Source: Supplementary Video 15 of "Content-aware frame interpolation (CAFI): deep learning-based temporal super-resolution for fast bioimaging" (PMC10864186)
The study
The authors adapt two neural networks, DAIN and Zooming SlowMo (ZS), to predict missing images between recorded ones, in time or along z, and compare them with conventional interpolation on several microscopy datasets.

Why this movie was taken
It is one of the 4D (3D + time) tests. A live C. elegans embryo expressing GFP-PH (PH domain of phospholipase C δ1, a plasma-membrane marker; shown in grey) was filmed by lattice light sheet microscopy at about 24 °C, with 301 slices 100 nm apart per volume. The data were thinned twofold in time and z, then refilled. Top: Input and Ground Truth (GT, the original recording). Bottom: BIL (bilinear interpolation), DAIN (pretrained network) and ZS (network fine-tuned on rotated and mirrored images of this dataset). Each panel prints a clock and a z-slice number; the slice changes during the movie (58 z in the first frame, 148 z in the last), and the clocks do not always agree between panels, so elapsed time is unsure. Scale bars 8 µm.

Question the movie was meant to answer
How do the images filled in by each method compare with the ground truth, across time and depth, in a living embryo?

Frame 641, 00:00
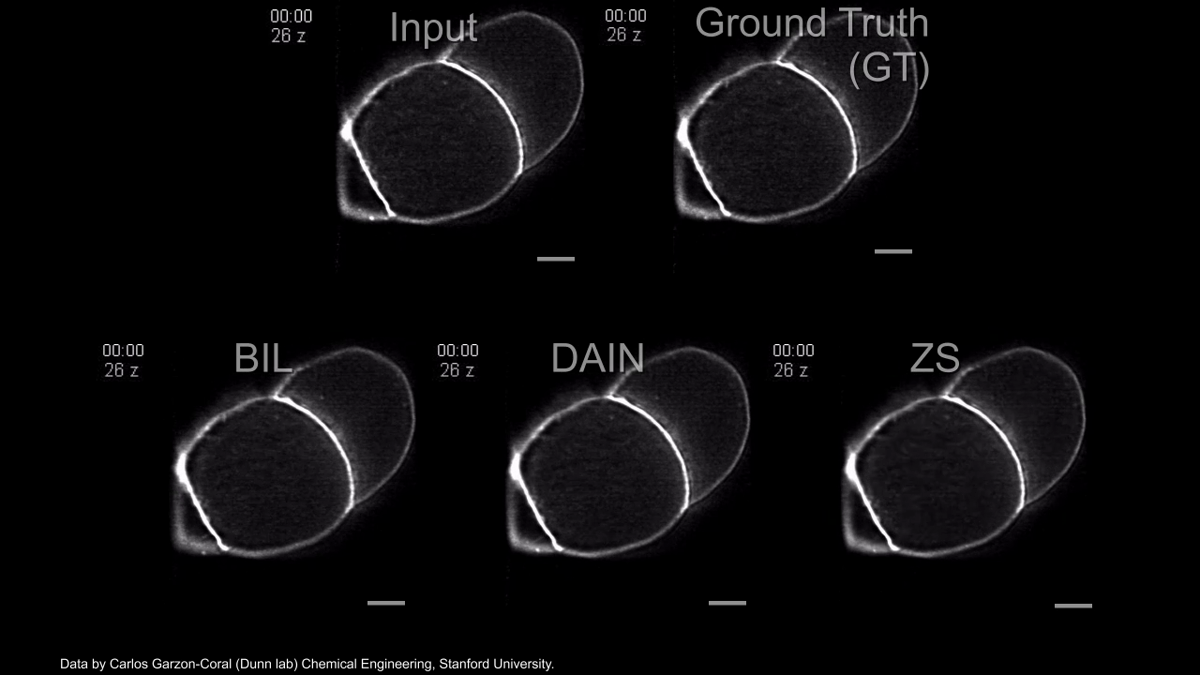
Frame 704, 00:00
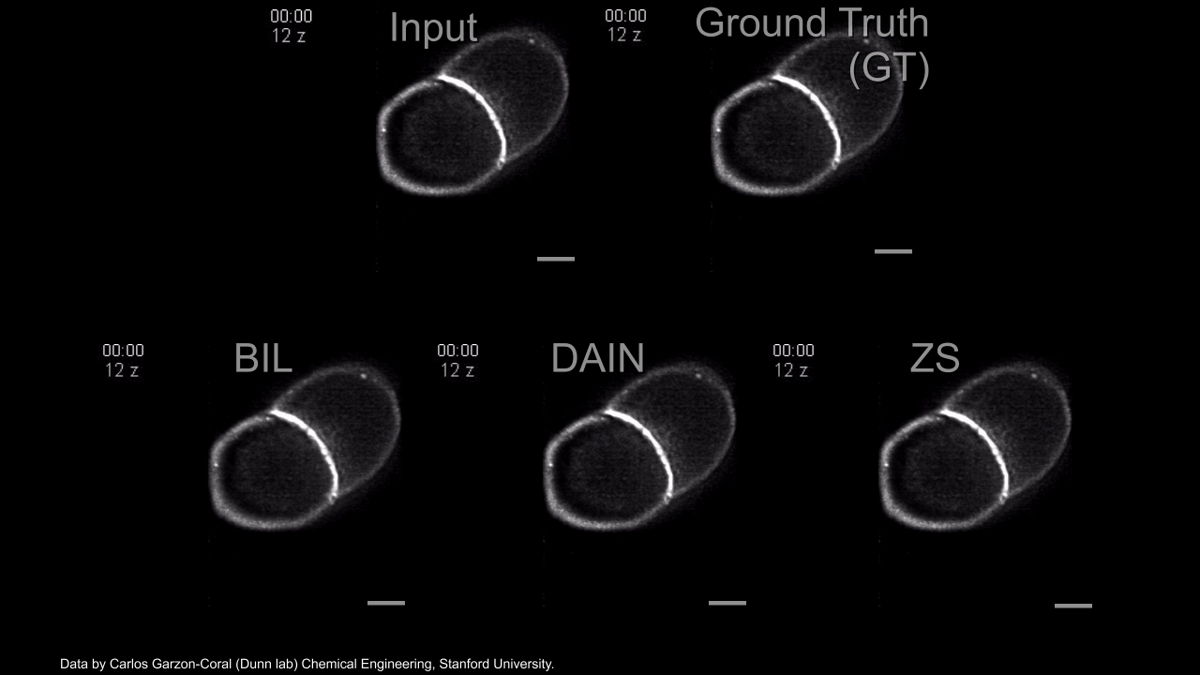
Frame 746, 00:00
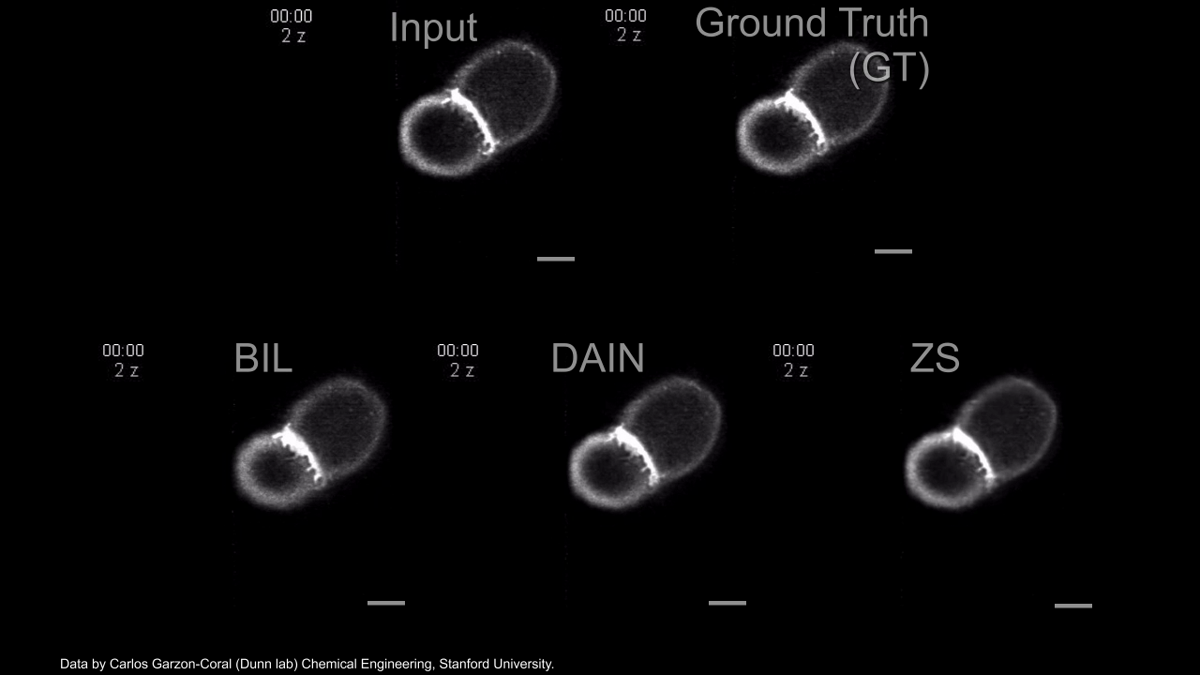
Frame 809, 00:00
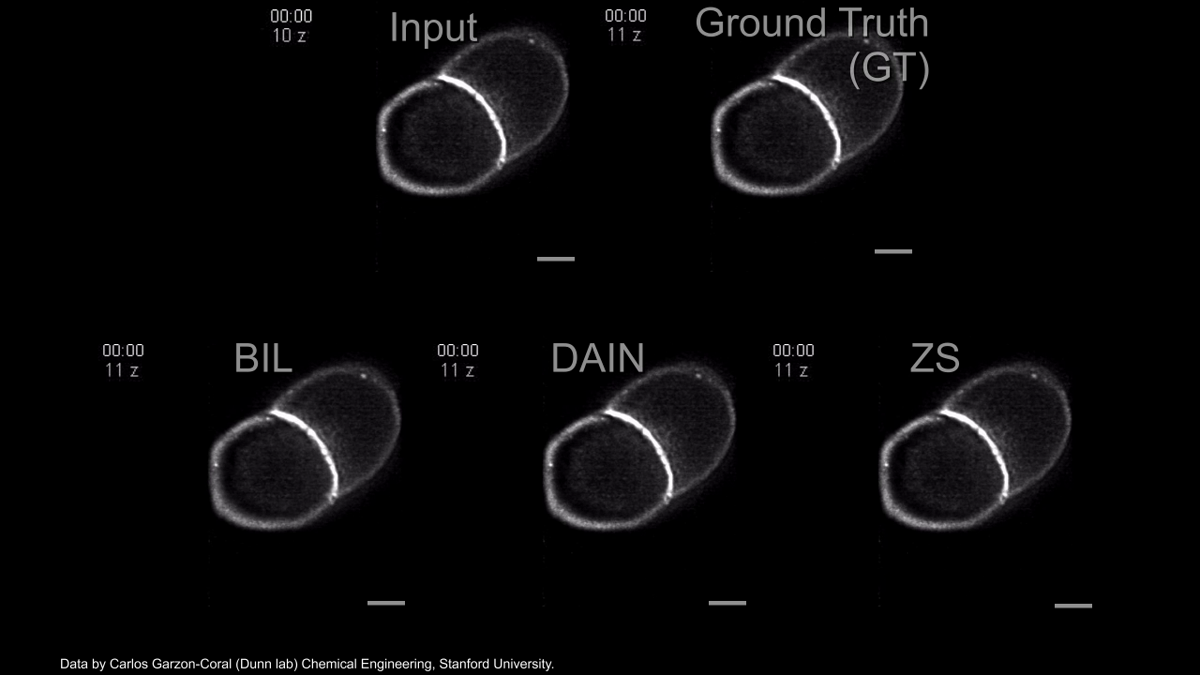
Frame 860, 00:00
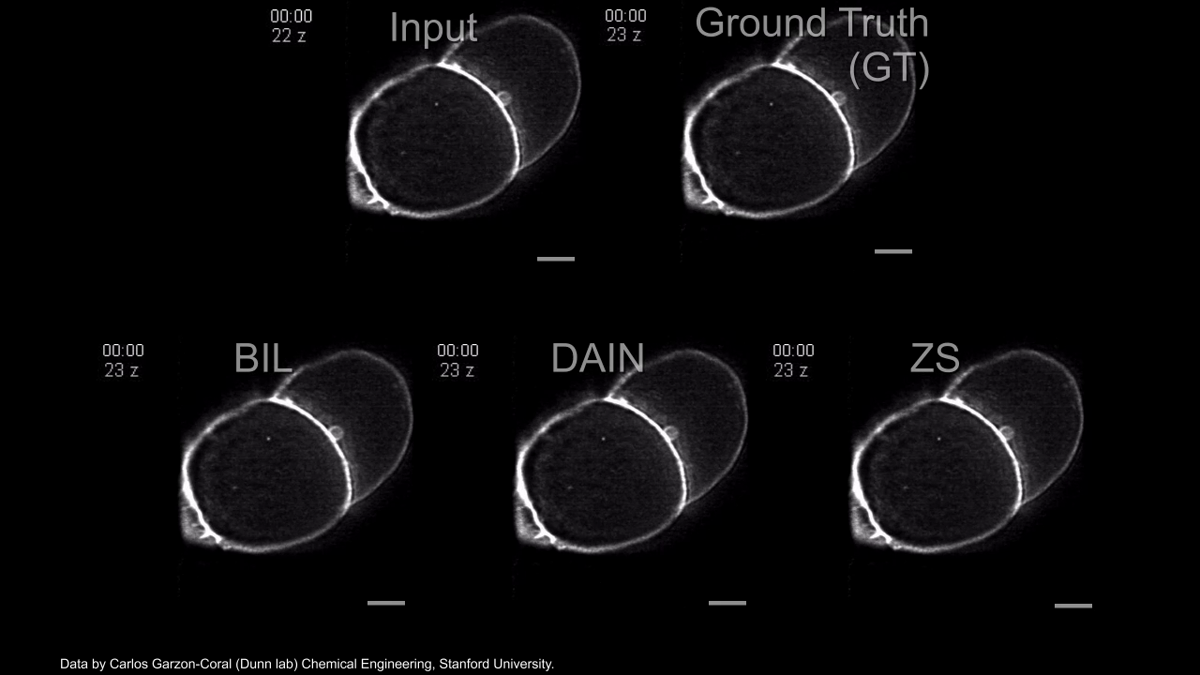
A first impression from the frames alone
Spikes and folds concentrate where blastomeres part, at several independent contacts. Seen: contact interiors are smooth lines at shallow levels, but the edges carry branched spikes, beads and small dark pockets at four different borders, in recorded slices as well as interpolated ones, before either AB cell furrows. They persist on both passes at the shallow end, so they are structures in the frozen volume. Inference: they may be contact-edge filopodia or small lamellae, for example EMS creeping over ABp, or slack membrane held near the contact perimeter before the next cleavage. The repeated placement suggests a rule, not a chance wrinkle.

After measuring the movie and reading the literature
Finger-like spikes at two shallow blastomere contact edges
In one four-cell worm embryo, short bright membrane fingers stick out from the shallow edges of two of the four cell contacts examined; they look like the filopodia already described at such contacts, and they do not clearly ring the whole contact.

The claim tested is that spikes and folds mark the edges of blastomere contacts as a rule. The evidence does not support a rule. Resolved spikes occur at the shallow edges of 2 of 4 named contacts, in one volume of one embryo; a third is only beaded, and the fourth is too blurred to judge. The side ends of the ABp-P2 contact show no excess at 26-90 z (0.33-0.44 vs 0.39-0.45 on free surface), so even there spikes do not ring the perimeter. Some interiors are also textured: ABp-EMS at 93-98 z and ABa-ABp at 60-90 z.

What remains is real. Where ABp first meets P2 (0-4 z), bright branches up to about 12 pixels long lie over the ABp side and fade within about 1-2 um of depth. Where ABa first meets ABp (18-25 z), beads give way to a branched fringe with a dark pocket, then a detached spike, then a straight line. Neighbouring slices agree, and the branches appear in Ground Truth and, by eye, in the Input, so interpolation did not make them.

The first slices graze the cell, so the free ABp surface in the same slices is the control. In an ABp-side band free of neighbouring membranes, ABp-P2 reads 1.78, 1.11 and 0.99 at 0-5 z against 0.40-0.43, and matches the free surface by 18-22 z. At least one contact window beats every free window in 6 of 6 slices below 5 z, and in 1 of 5 slices from 5 to 9.4 z. A second measure is weaker: edge roughness exceeds the free surface only at 0-3 z (four slices) and is lower at 3-5 z. The ABa-ABp fringe rests on images; the ABp-side band does not peak at its edge, because the spikes lie on the ABa side.

Cause is untested. There is no actin marker, brightness clips, and these depths are shown at one time only. Filopodia or small lamellar fringes are the best reading (about 60%); slack folds and oblique ruffles remain.

The source paper's relevant text and figures do not report the structures. PMC6679585 does for this stage and marker: CYK-1-tipped finger-like projections at contacts of two- and four-cell embryos, with zygotic filopodia needing CYK-1 and ARP-2/3. What is left as new is a depth profile at one contact. Filming shallow slices with an actin marker, in several embryos, would settle it.

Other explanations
1. Slack membrane folds or wrinkles at the shallow edge: 0.22. For: broad bright zone at 0-2 z, beads. Against: branched needles, one separated from the contact line. A frozen volume cannot exclude it.
2. Oblique sectioning of a gently ruffled contact: 0.13. For: outline moves 5-7 px per slice at 0-2.5 z, free roughness rises too, and spikes are missing where the contact is cut upright. Against: the equally oblique free surface in the same slices lacks the texture (0.40-0.43 vs 0.99-1.78); at ABa-ABp the outline shift is only about 1 px per slice.
3. Scattering, deconvolution or interpolation: 0.05 for shallow spikes (present in GT and Input); about 0.6 for the deep ABa-EMS streaks.

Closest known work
PMC6679585 (opened), nearest: C. elegans filopodia with mCherry::PH-PLCdelta1; 'Intercalating CYK-1-tipped finger-like projections were also observed at regions of cell-cell contacts at both two- and four-cell stages' (Fig. 2C, surface images; figure itself not viewed). Formation in the zygote lost without CYK-1 and ARP-2/3. Same: marker, stage, place, shape. Left as new: only a depth profile at one contact (excess at 0-5 z, gone by 18-22 z) and a second contact by eye.
PMC8484649 (opened): ABpl lamellipodium into the EMS groove; later and larger.
PMC6776615 (opened): intercalating lamellipodia; says blastomeres do not form bona fide protrusions for directional migration.
PMC12236823 (opened): embryo mechanics, no match for protrusions.

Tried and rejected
Thin-branch skeleton count: counts the thin contact line itself in deeper slices. Automatic Input-GT registration: hit its search limit (r = 0.18), so the comparison is visual only. Wide-band texture along vertical contact borders: confounded by Y-junctions; replaced by the ABp-side band. ABa outer roughness at 23-28 z and free-surface edge values beyond 65 z: neighbour or tracking artefacts. A perimeter ring: rejected at the P2 ends. ABa ends are raised at 45-90 z (0.47-0.73 vs 0.40-0.41), but so is the ABa middle (0.46-0.64), so no clear edge effect. 'Both passes' is one volume shown twice, not a repeat.
Not possible here: fold density in full 3D against geodesic distance, actin or cadherin imaging, perturbation, other embryos.

